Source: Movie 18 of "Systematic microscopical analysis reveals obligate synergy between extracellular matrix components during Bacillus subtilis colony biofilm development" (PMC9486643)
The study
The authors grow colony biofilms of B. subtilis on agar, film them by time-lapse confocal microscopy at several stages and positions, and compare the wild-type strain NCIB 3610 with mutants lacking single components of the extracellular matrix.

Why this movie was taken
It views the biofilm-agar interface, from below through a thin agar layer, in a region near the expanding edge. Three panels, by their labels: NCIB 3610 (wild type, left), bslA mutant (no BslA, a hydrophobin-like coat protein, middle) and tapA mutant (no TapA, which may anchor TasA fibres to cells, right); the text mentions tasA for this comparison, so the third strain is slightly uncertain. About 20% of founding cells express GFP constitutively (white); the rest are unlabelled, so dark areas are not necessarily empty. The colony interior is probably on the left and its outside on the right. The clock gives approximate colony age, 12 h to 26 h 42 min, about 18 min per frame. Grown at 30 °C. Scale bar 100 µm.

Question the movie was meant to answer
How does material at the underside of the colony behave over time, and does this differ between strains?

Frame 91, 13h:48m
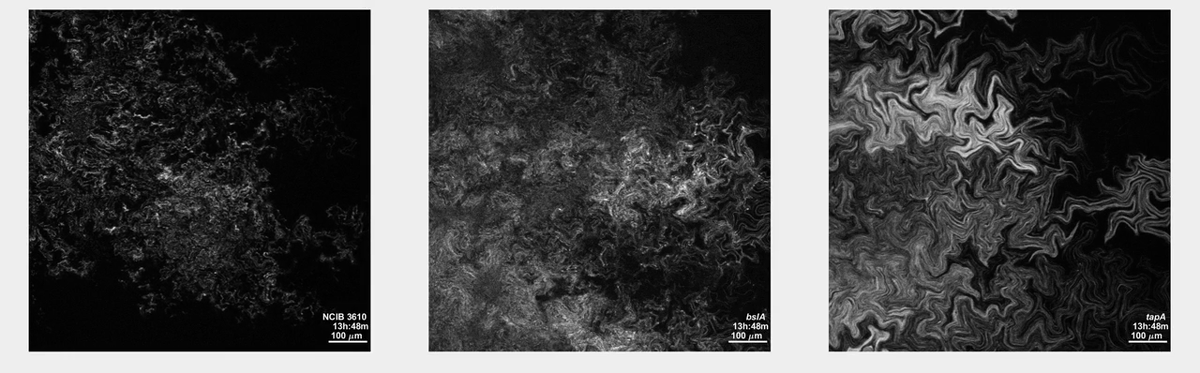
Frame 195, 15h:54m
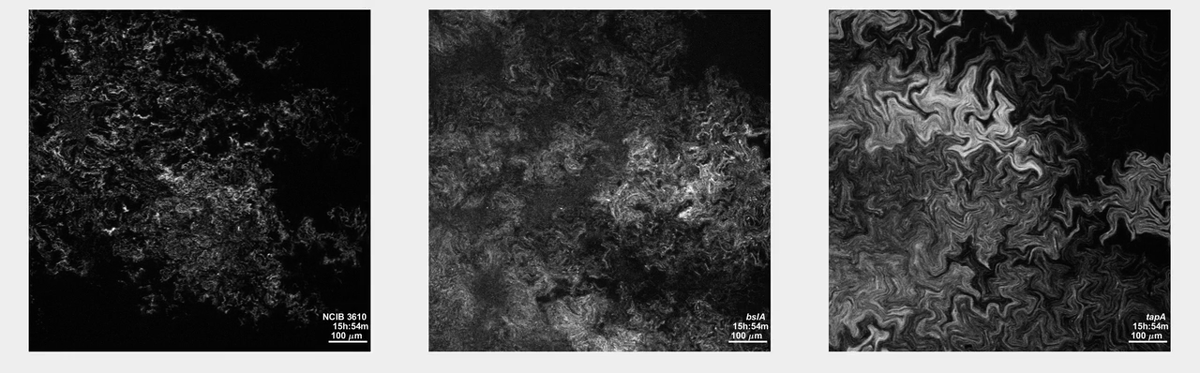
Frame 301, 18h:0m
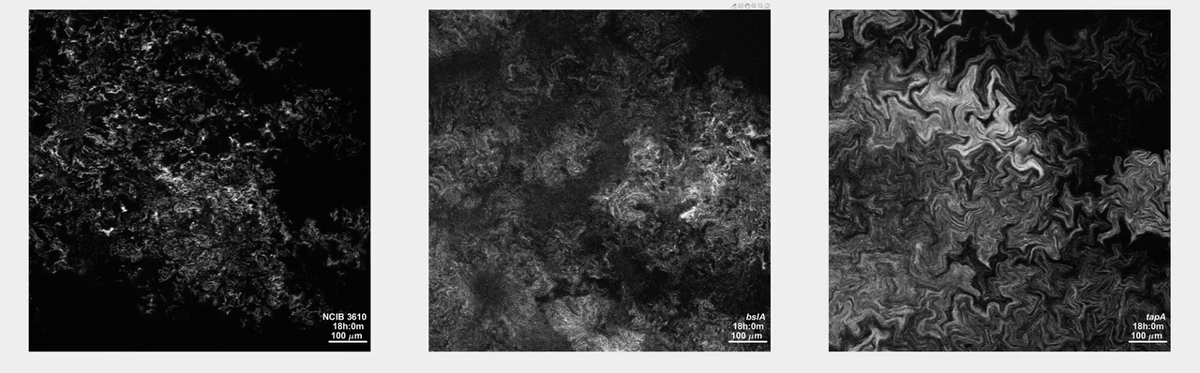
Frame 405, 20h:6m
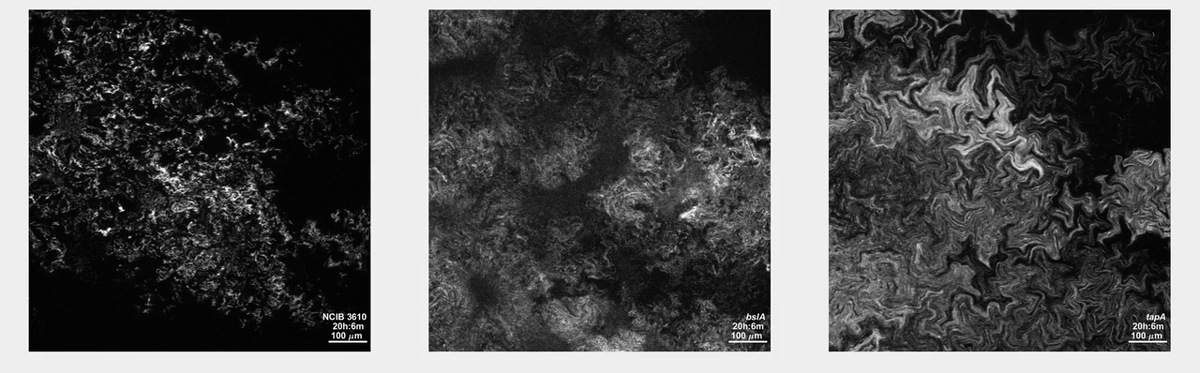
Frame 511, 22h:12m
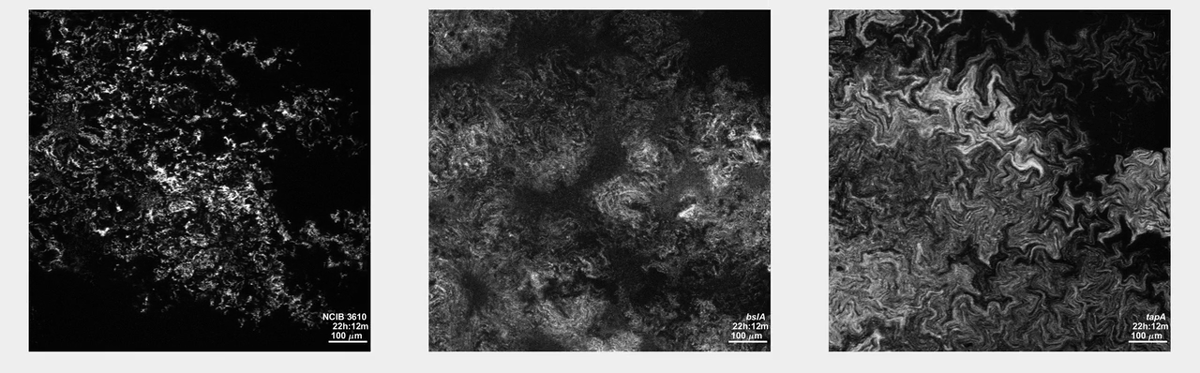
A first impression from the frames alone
A reversal front: the basal layer stops moving outward and turns back, first inside and later toward the edge. Tracking in the notes shows chains carried outward, then inward, with their neighbours kept. The wild type turns at about 14 h inside and about 20 h near the edge. In bslA the turn runs from about 14-16 h to 21-22 h. Inner and outer cells of one field move in opposite directions at the same time, so stage drift alone cannot explain it. The background does not predict an inward phase. Inference: outward growth pressure fades with local age or thickness, and tension from further in (wrinkling, swelling, drying or agar strain) takes over.

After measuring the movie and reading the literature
Underside of bacterial colony turns back, inside first
In one film each of two Bacillus subtilis strains, the bottom layer of the colony first creeps outward and then back toward the centre, the inner part turning hours before the outer part, as the film's authors already described in words.

What could not be tested comes first: there are no agar beads, no height data and no second underside colony, so cause and mechanism stay open.

The first reader saw correctly. In 2 of 2 underside fields, one wild type and one bslA, the layer moves out, then back, and the inner side turns first. I reduced the file to its 50 real time points and tracked small windows; planted shifts were recovered. The wild type turns at 13.5 h at the interior side and 20.7 h at the outer side, bslA at 14.1 and 21.6 h, in order across 11 of 11 columns. Both fit an outward-moving turn of about 100 um/h. At 16-17.5 h the two ends of each field move in opposite directions by a few um/h.

Opposite signs in one field rule out stage drift alone. The stretch is mainly radial, which rules out zoom. Two other underside fields, the third panel and epsH, show no turn, so drying of the thin agar is an unlikely sole cause, although epsH drifts inward by up to 1.8 um/h in the first 1.5 h.

The word front needs care. In a steadily stretching layer, any whole-field change of speed sweeps the zero-crossing across it. In the wild type the slowing itself is staggered, from 14.2 h inside to 18.9 h outside. In bslA it is nearly simultaneous, so a travelling event is supported in only 1 of 2 fields.

The best inference is a cohesive layer dragged inward from further in while its outer part is still carried out. Whether it slides over the agar or takes the agar along is unknown. Fading pressure with age or thickness was not tested.

The finding is in the source paper. Section 2.6 says both strains move outward before reversing, interior first, then stretch and drag the rest, and links this to the indentations of Fig. 1C. I add only numbers. Related work shows friction loading a biofilm toward its centre while gel deforms and wrinkles spreading to the edge.

One side result departs from the text: the single bslA air-side field also turns, about 14.4 h inside to 20.1 h outside, while the wild-type top moves outward throughout. mmc26 is the same field as the main bslA panel, so it adds no replicate. The supplement names the third strain tasA, not tapA.

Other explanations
1. Stage drift alone: excluded, opposite signs coexist in one field. Drift plus steady stretch remains possible, most of all for bslA, where slowing is near-simultaneous. Third-panel drift is mostly within about 1.7 um/h, but jitter between panels is uncorrelated (|r| up to 0.14), so I cannot show that they share a session. About 0.1.
2. Agar strain from drying of the thin 750 ul pad, inverted and lidless: the third panel and epsH, same stated set-up, hardly move late; bslA also turns on the thicker-agar, non-inverted air-side set-up. Against this dismissal: epsH drifts inward across 10 of 11 columns at up to 1.8 um/h in 12-13.5 h before fading. As sole cause about 0.1; agar deformed by the colony is probably part of the effect (Fig. 1C indentations).
3. Projection effect (maximum projections of z-stacks; sinking or folding layers): smooth fields and high correlation peaks speak against it, but no z data are available. About 0.05.
4. Zoom or refraction as agar thins: the stretch is radial, not isotropic. Excluded as the main cause.

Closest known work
Nearest: PMC9486643 (opened), the same movie and the same claim in words. Left as new: only the numbers (turn times, about 100 um/h, radial strain), the kinematic caution for bslA, and the bslA air-side turn.
PMC7556879 (opened, search passages): V. cholerae and P. aeruginosa; friction loads the biofilm toward its centre while the gel is stretched outward and deforms. Same mechanical ingredients; different species, and no timed reversal of the basal layer in the passages read.
PMC7823598 (opened, results and discussion): B. subtilis biofilm-agar interface with microspheres over days; no inward-turning front found.
PMC6453567 (opened, search passages): V. cholerae wrinkling spreads to the edge, then expansion slows; no inward flow in those passages.
PMC12934947 (opened by keyword only, no match): swelling gel in B. subtilis.
PMC9802340 (not opened): transient stresses under Serratia colonies.

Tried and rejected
A first tracking script returned no output and was rewritten. mmc26 was opened as a replicate and rejected as the same field. mmc19 and mmc20 proved to be edge movies. The search for shared stage jitter between panels failed (|r| up to 0.14). WT air-side speeds are clipped by the search limit (about 51 um/h) and are lower bounds. epsH duplicate removal kept 58 frames instead of 50, so its clock bins and speeds are approximate. epsH as underside (Movie 23) is by file order, not by an on-screen label. The tapA/tasA panel identity was not settled. Results against the reading: near-simultaneous slowing in bslA; no turn in the WT air panel; early inward drift in epsH; poor linear fit in early bslA.

